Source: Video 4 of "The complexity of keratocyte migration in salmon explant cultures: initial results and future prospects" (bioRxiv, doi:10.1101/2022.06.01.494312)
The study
The authors pluck scales from freshly killed farmed Atlantic salmon (Salmo salar), stick them to glass-bottom dishes in antibiotic-supplemented saline (HBSS, no nutrients), and film the skin epithelial cells (mainly keratocytes) that come off the scales, both as sheets and as individual cells.

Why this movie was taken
It belongs to the single-field series, imaged every 5 s near a scale edge to see the behaviour of individual cells in detail. It is a small cropped field, a single panel. Imaging is label-free differential interference contrast (DIC) at room temperature: there is no dye or fluorescent marker, and grey shading reflects optical gradients in the cell, not a specific molecule. Focus and contrast were set to show the lamellipodium, the very thin sheet a keratocyte spreads on the glass. The printed clock runs from 0 to 750 s over 16 frames, so about 50 s per frame. The scale bar is probably 20 µm (the value given for the matching figure). No drug or other treatment is described.

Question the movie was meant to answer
How does an individual keratocyte move over the glass, and what do its shape and lamellipodium do over time?

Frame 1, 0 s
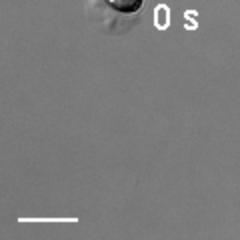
Fish keratocytes are the epidermal cells that close skin wounds, and a plucked scale carries them onto glass already primed to crawl. In well-studied keratocytes, Arp2/3-branched actin polymerizes against the front membrane and pushes out a thin lamellipodium. Adhesions grip the substrate so that this network stays nearly still while the cell advances over it, and myosin II contraction at the rear and sides helps disassemble the network and pulls the cell body forward. Membrane tension helps hold the shape together, so a cell can glide for many minutes without external guidance. The saline contains no nutrients, so movement here would have to run on the cell's own reserves. The movie asks how steadily one salmon cell keeps this up.

One keratocyte is only partly in the field. Its rounded body, roughly 12 µm across if the bar is 20 µm, gives strong DIC relief because it is thick and holds the nucleus and most organelles. A faint, much thinner skirt, the lamellipodium, reaches some 7 µm beyond it onto empty glass, with a short dark ridge that is probably a fold or ruffle. The cell is therefore attached and spread, and probably polarized toward the open glass, but a single frame cannot show whether it is moving.

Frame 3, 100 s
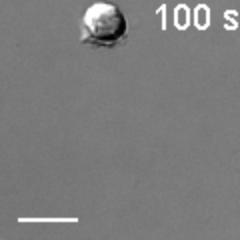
The keratocyte is crawling, but its front has nearly stalled while the cell body keeps coming, so the lamellipodium is collapsing. In the first 50 s the body travelled roughly 7 µm, about 8 µm/min, and the front gained about 4 µm. In the next 50 s the body still moved 4 to 5 µm, but the front gained less than 1 µm. The skirt ahead of the body has therefore narrowed from about 7 to 3 µm, and its smooth sheet has crumpled into dark ridges, with a pointed corner still out on one flank.

Actin assembly at the front has probably fallen behind disassembly, or front adhesions have let go, while actomyosin contraction and stored tension go on pulling the body forward. The ridges suggest slack membrane being folded, and the corner may be a surviving adhesion. DIC cannot separate these causes. The body, now wholly in view, is nearer 14 µm across, and no trailing tail is seen.

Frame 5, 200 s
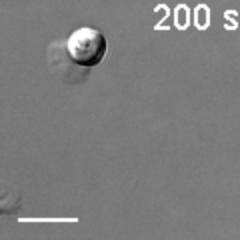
The keratocyte has recovered from its collapse by building a new lamellipodium, centred close to its existing direction of travel. By 150 s a faint sheet had started on the flank that kept the pointed corner. By 200 s it reaches 6 to 7 µm beyond the body in two lobes with a shallow notch between them, while the opposite flank has no visible skirt. The body advanced about 5 µm in each 50 s (roughly 6 µm/min), so the stall did not stop translocation. Its course shifted by only about 10° toward the new sheet, little more than can be measured here, so the cell recovered without a clear turn.

The surviving corner probably kept its adhesions and biased where actin assembly restarted; the notch may mark slower assembly or a local anchor. The body was briefly lumpy at its rear, then became rounder and slightly narrower, consistent with cortical contraction there, although DIC cannot show myosin.

A second cell's thin, ridged sheet has come into view at the field edge, too far away for visible contact to explain the recovery.

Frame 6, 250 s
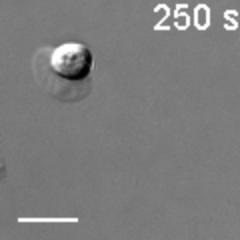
The keratocyte has returned to coordinated gliding: its front now extends about as fast as its body follows. The body moved roughly 7 µm in 50 s (about 8 µm/min, its early pace), while the lamellipodium's leading edges advanced 5 to 6 µm along each flank, so the sheet still reaches 6 to 7 µm ahead of the body. The notch has largely filled, joining the two lobes into a nearly continuous rounded front. This weakens the idea of a lasting anchor and favours a patch where actin assembly had lagged, probably helped by membrane tension smoothing the edge.

The body has become slightly oval, with its long axis roughly across the direction of travel, as is typical of gliding keratocytes; lateral actomyosin tension could do this, but DIC cannot show it. Faint ridges in one lobe suggest the sheet is not fully taut.

The second cell has shifted along the field edge and almost left view, without visible contact.

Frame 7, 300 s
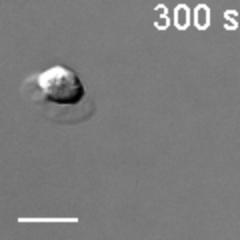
The keratocyte is gliding faster, spreading its lamellipodium sideways and starting to turn toward the newly spread side. The body moved 8 to 9 µm in 50 s (about 10 µm/min, the fastest so far), and the leading lobe advanced about 7 µm, so 6 to 7 µm of sheet still lies ahead of the body. Protrusion is therefore nearly matching translocation, unlike in the early stall.

The sheet now spans about 25 µm, up from roughly 20 µm, because the leading lobe has extended past the body on the flank that had no skirt at 200 s. The body's course has swung about 20° toward that flank. Actin assembly has probably shifted along the front from the flank where it restarted, taking the direction of pull with it. The side lobe advanced only about 4 µm, and its junction with the leading lobe is faint and indented, so the front may not be as continuous as it seemed at 250 s.

The body's rear has become angular, with straight sides meeting at a blunt point. This is consistent with tension against a lingering rear adhesion, though uneven cortical contraction could also do it. The second cell has left view.

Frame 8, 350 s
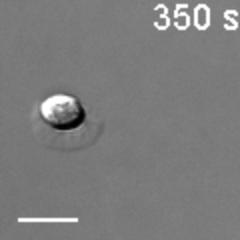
The keratocyte is in its most regular gliding form so far, with protrusion, body movement and rear retraction matched, while it follows a curve. In 50 s the body and the leading edge each advanced about 9 µm (roughly 11 µm/min), keeping about 7 µm of lamellipodium ahead of the body. The body's course swung another 25 to 30° without losing speed. The two lobes have become one smooth arc about 24 µm wide, so the indentation at 300 s was transient.

The front has been rebalanced rather than simply enlarged: the old side lobe, on the outside of the turn, drew in by about 3 to 4 µm while the inner flank spread outward by about 3 µm. Actin assembly has probably become concentrated toward the inner flank, steering the cell, with membrane tension smoothing the edge. Well-studied keratocytes also often change from straight to circular paths (PMC5705165).

The rear has lost its blunt point and the body is a smooth oval, about 15 by 12 µm, lying roughly across the path. This fits release of a lingering rear adhesion, though more even cortical contraction would look similar. Faint streaks running forward through the sheet could be actin ribs or shallow folds.

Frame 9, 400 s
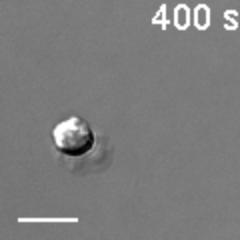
The keratocyte is still translocating quickly and turning, but its lamellipodium is losing the even, taut form of the previous interval. The body moved 9 to 10 µm in 50 s (about 11 µm/min) and the foremost edge advanced about 8 µm, leaving 6 to 7 µm of sheet ahead, so this is not a repeat of the early stall. Its course swung a further 20° or so in the same sense.

The sheet has narrowed from about 24 to 20 µm because the old side lobe, on the outside of the turn, has withdrawn, while the recently spread inner flank still reaches about 6 µm past the body. This one-sided withdrawal fits the continuing turn. The smooth arc has become uneven, with broad dark folds and a suggestion of two lobes. Actin assembly or adhesion has probably become patchy, letting parts of the sheet slacken or lift and ruffle; DIC cannot tell which.

The body is rounder, about 14 by 13 µm, and a small knob has formed at its rear. Like the blunt point at 300 s, this could reflect a lingering adhesion or uneven cortical contraction. The regular form at 350 s was therefore transient, although speed held.

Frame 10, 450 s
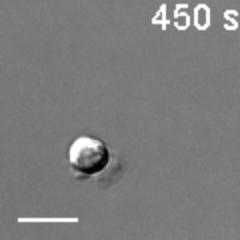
The keratocyte has kept its body moving and turning while its lamellipodium breaks apart and shrinks. The body travelled about 8 µm in 50 s (roughly 10 µm/min), but the foremost edge advanced only 5 to 6 µm, leaving about 5 µm of sheet ahead. What had been an uneven but shared front is now one main lobe about 12 µm wide, offset to the inner flank of the turn. On the other flank only a short dark ridge remains, close against the body, with almost no visible sheet between the two.

The patchiness at 400 s was therefore the start of a partial collapse. Actin assembly or adhesion has probably failed on the ridged flank, letting the sheet fold as the body caught up with it, while the remaining lobe still protrudes. The body's course swung another 15 to 20° toward that lobe, so the cell has turned by more than 80° since 250 s, following the side where sheet persisted.

As in the early stall, body movement can briefly outlast matched protrusion, probably through continued contraction. In other keratocytes the body's stress fibres keep rolling even after the leading edge is cut off (PMC6050267).

The rear knob has gone and the body is nearly round, about 13 µm across, which fits adhesion release or more even cortical tension.

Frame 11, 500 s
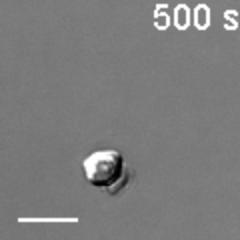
The keratocyte has entered a second general collapse of its lamellipodium, and its body is now slowing too. The body moved about 6 µm in 50 s (7 to 8 µm/min, down from roughly 10), straight toward the remaining lobe, while that lobe's edge gained only 3 to 4 µm. About 3 µm of sheet is left ahead, folded into a compact, sharply relieved ridge 8 to 9 µm wide; the short ridge on the other flank is no longer visible.

The strong relief suggests that the sheet has thickened or lifted as actin assembly or adhesion weakened and the body crowded forward. This repeats the stall at 100 s, so protrusion in this cell appears episodic rather than steadily sustained.

The body has changed from round to angular, about 13 by 12 µm, with straight sides meeting at corners, including one at the rear. Lingering adhesions resisting cortical contraction could do this, as could uneven contraction alone. A faint trace beside the folded lobe may be thin sheet, but renewed spreading is not yet evident.

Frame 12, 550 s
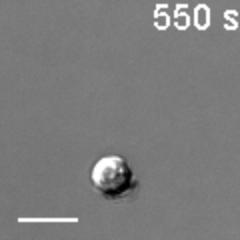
The keratocyte has slowed to its lowest pace yet but is probably beginning to rebuild its front. The body moved just under 4 µm in 50 s (4 to 5 µm/min), roughly along its previous path. The compact folded ridge has gone, replaced by a very faint, broader fringe about 12 µm wide that reaches 3 to 4 µm ahead of the body, with a short dark fold at one flank.

The lower relief suggests that the fold has flattened or been absorbed as actin assembly restarts against the membrane and new sheet grips the glass. The fringe is faint enough that slight defocus could blur its edge, so recovery is tentative. The slowing suggests that contraction alone could not sustain translocation once little adherent sheet remained.

The body has lost its corners and become nearly round, about 13 µm across. This fits release of the lingering rear adhesions, or more even cortical tension in a less well-spread cell; DIC cannot separate these.

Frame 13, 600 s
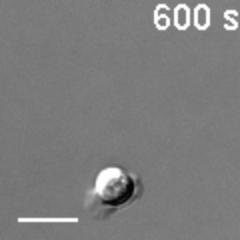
The keratocyte has rebuilt its lamellipodium, confirming the tentative recovery at 550 s, but its body has not yet sped up: it moved about 4 µm in 50 s (roughly 5 µm/min). The new sheet has two lobes, one on each flank, spanning about 19 µm. The larger reaches about 5 µm beyond the body, ahead and to one side, over glass that was empty at 550 s, so it is fresh protrusion rather than a trailing remnant. The other reaches about 3 µm and replaces the short dark fold on its flank, while only a rim of about 2 µm lies between them.

The body's course has swung by about 40° toward the larger lobe, against the sense of the earlier long turn. The step is short, so the angle is approximate, but the larger lobe is probably already pulling the cell its way.

Actin assembly has probably restarted in separate patches, as at 200 s, with the middle lagging. Renewed sheet without faster translocation suggests that adhesions and traction are still being built up. Streaks in the larger lobe could be actin ribs or slack folds. The body stays nearly round, about 13 µm across.

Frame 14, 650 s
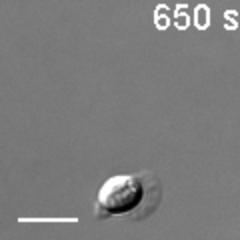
The keratocyte has settled its two-lobed start in favour of the lobe that was smaller at 600 s. That lobe's edge advanced about 6 µm in 50 s and is now a smooth, rounded sheet about 17 µm wide, reaching 6 to 7 µm beyond the body. The formerly larger lobe drew in by about 3 µm to a small pointed remnant on the opposite flank, so its size at 600 s was a poor guide to which would win. The lobes probably competed for actin assembly or were coupled through membrane tension, although loss of adhesion in the shrinking lobe could also explain the outcome.

The body still moved only 3 to 4 µm (about 4 µm/min), so protrusion is outpacing translocation, the reverse of the collapses. Its shift partly toward the winning lobe suggests a turn is starting. The body has stretched from round to oval, about 15 by 12 µm, roughly along the line between remnant and new sheet. Opposing traction from the two could do this, as could cortical contraction.

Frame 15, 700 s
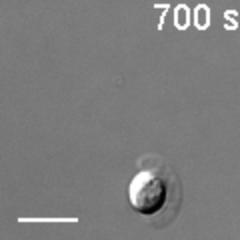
The keratocyte has turned sharply and recovered fast gliding, now led by the lobe that won at 650 s. Its body moved about 9 µm in 50 s (roughly 11 µm/min, more than double the previous interval), toward that sheet, on a course about 60° from that of the previous interval. This resumes the sense of the long turn between 250 and 450 s. The leading edge advanced about 7 µm, leaving 5 to 6 µm of lamellipodium ahead. The pointed remnant has gone, and the rear moved forward about 10 µm.

Traction from the new sheet, with contraction, probably overcame the remnant's adhesions; their release would explain the sudden acceleration. Strengthening front adhesions could contribute, and DIC cannot separate the two.

The sheet has spread sideways from about 17 to 25 µm, including a rounded flank lobe over glass that was empty at 650 s, so actin assembly has probably spread along the edge. That lobe's pronounced rim could be a fold or ruffle. The oval body, about 14 by 12 µm, now lies across the new path, as at 350 s, which fits realigned lateral tension.

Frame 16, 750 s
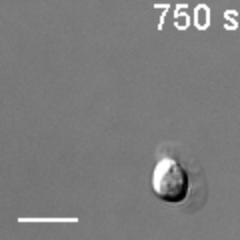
The keratocyte is sustaining its recovered fast glide, with protrusion and body movement matched, and is still turning. The body moved about 9 µm in 50 s (10 to 11 µm/min) and the main leading edge advanced about 8 µm, keeping 6 to 7 µm of lamellipodium ahead. Its course swung a further 20 to 25° toward the flank lobe.

The front is still not one taut arc. Its span is nearly unchanged, about 24 µm, but a shallow indentation separates the main sheet from the flank lobe, which travelled with the body. That lobe's rim has faded to a diffuse edge, so the fold suspected at 700 s has probably flattened, although the lobe could instead have lifted out of focus. The body, still about 15 by 12 µm, now tapers toward the lobe; traction from that side could both stretch the body and steer the cell, but uneven cortical contraction is also possible.

Over 750 s this cell kept crawling in nutrient-free saline, but as repeated cycles of protrusion, collapse and rebuilding. Its course turned mostly in one sense, by about 160° from 250 s on, as sheet persisted or regrew on one side. No visible cell contact explains these cycles, so they may be generated within the cell, although uneven adhesion to the glass cannot be excluded.

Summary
Fish keratocytes are known to crawl by coupling Arp2/3-driven actin assembly at the front to adhesion and actomyosin contraction that bring the body and rear forward. This salmon cell showed coupling that repeatedly failed and recovered. Its lamellipodium crumpled by 100 s while the body kept moving, then regrew from one flank by 150–200 s with little change of course. From 250 to 400 s the cell glided at up to 11 µm/min, with its smoothest front at 350 s. It curved steadily as it went, turning more than 80° by 450 s toward the flank where sheet spread and persisted, while the sheet on the outside of the turn withdrew. The sheet became uneven at 400 s, broke up at 450 s and folded into a compact ridge at 500 s, and the body slowed to about 4 µm/min by 550–650 s. Two new lobes appeared at 600 s. The cell first swung toward the larger, but the smaller dominated by 650 s; the cell then turned sharply toward it, regained about 11 µm/min by 700 s and was still turning at 750 s. Failing actin assembly or adhesion probably caused the collapses; label-free DIC cannot distinguish them. Distances assume a 20 µm bar.

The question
The movie answers this partly: clearly for movement and shape, not for mechanism. The keratocyte crawled throughout, covering about 100 µm of path at a mean near 8 µm/min, but its speed varied between about 4 and 11 µm/min. Its path curved mostly in one sense, by about 160° after 250 s, so it ended only about 65 µm from its start. Its body stayed compact, 12–15 µm across, while the lamellipodium ranged from a 24–25 µm-wide sheet to a small fold. The 250–350 s frames show gliding, 100 and 450–500 s show collapse, and 150–200 and 550–650 s show rebuilding. Turning runs through 300–450 s and returns at 600–750 s. One cell at 50 s sampling cannot show how typical this is, and brief ruffles would be missed.

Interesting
1. The body outlasted its front: it still moved about 8 µm in 50 s while the sheet broke up at 450 s, and slowed only afterwards. Stored tension and contraction may carry it briefly; in other keratocytes the body's stress fibres keep rolling after the leading edge is cut off (PMC6050267). The lag is fairly certain, its cause is not. Traction force microscopy, with and without blebbistatin, would test this.

2. Collapse occurred twice, about 400 s apart, without visible cell contact. This could be an internal actin–adhesion–tension cycle, or chance failures, perhaps from weak or patchy adhesion or starvation. On weakly adhesive surfaces other keratocytes are small and round, with variable protrusion (PMC3086868). Confidence in a rhythm is low with two events. Longer tracks of many cells, on uniform coatings and with or without glucose, with an actin reporter, would help.

3. The cell steered toward whichever side kept or built sheet: gradually at 300–450 s, then abruptly when the smaller lobe at 600 s won by 650 s. Lobes may compete through membrane tension or limited actin, or the loser may simply have detached. The turns and the switch are clear, competition is a guess. Imaging actin and adhesion together, or locally inhibiting Arp2/3 in one lobe, could separate these.

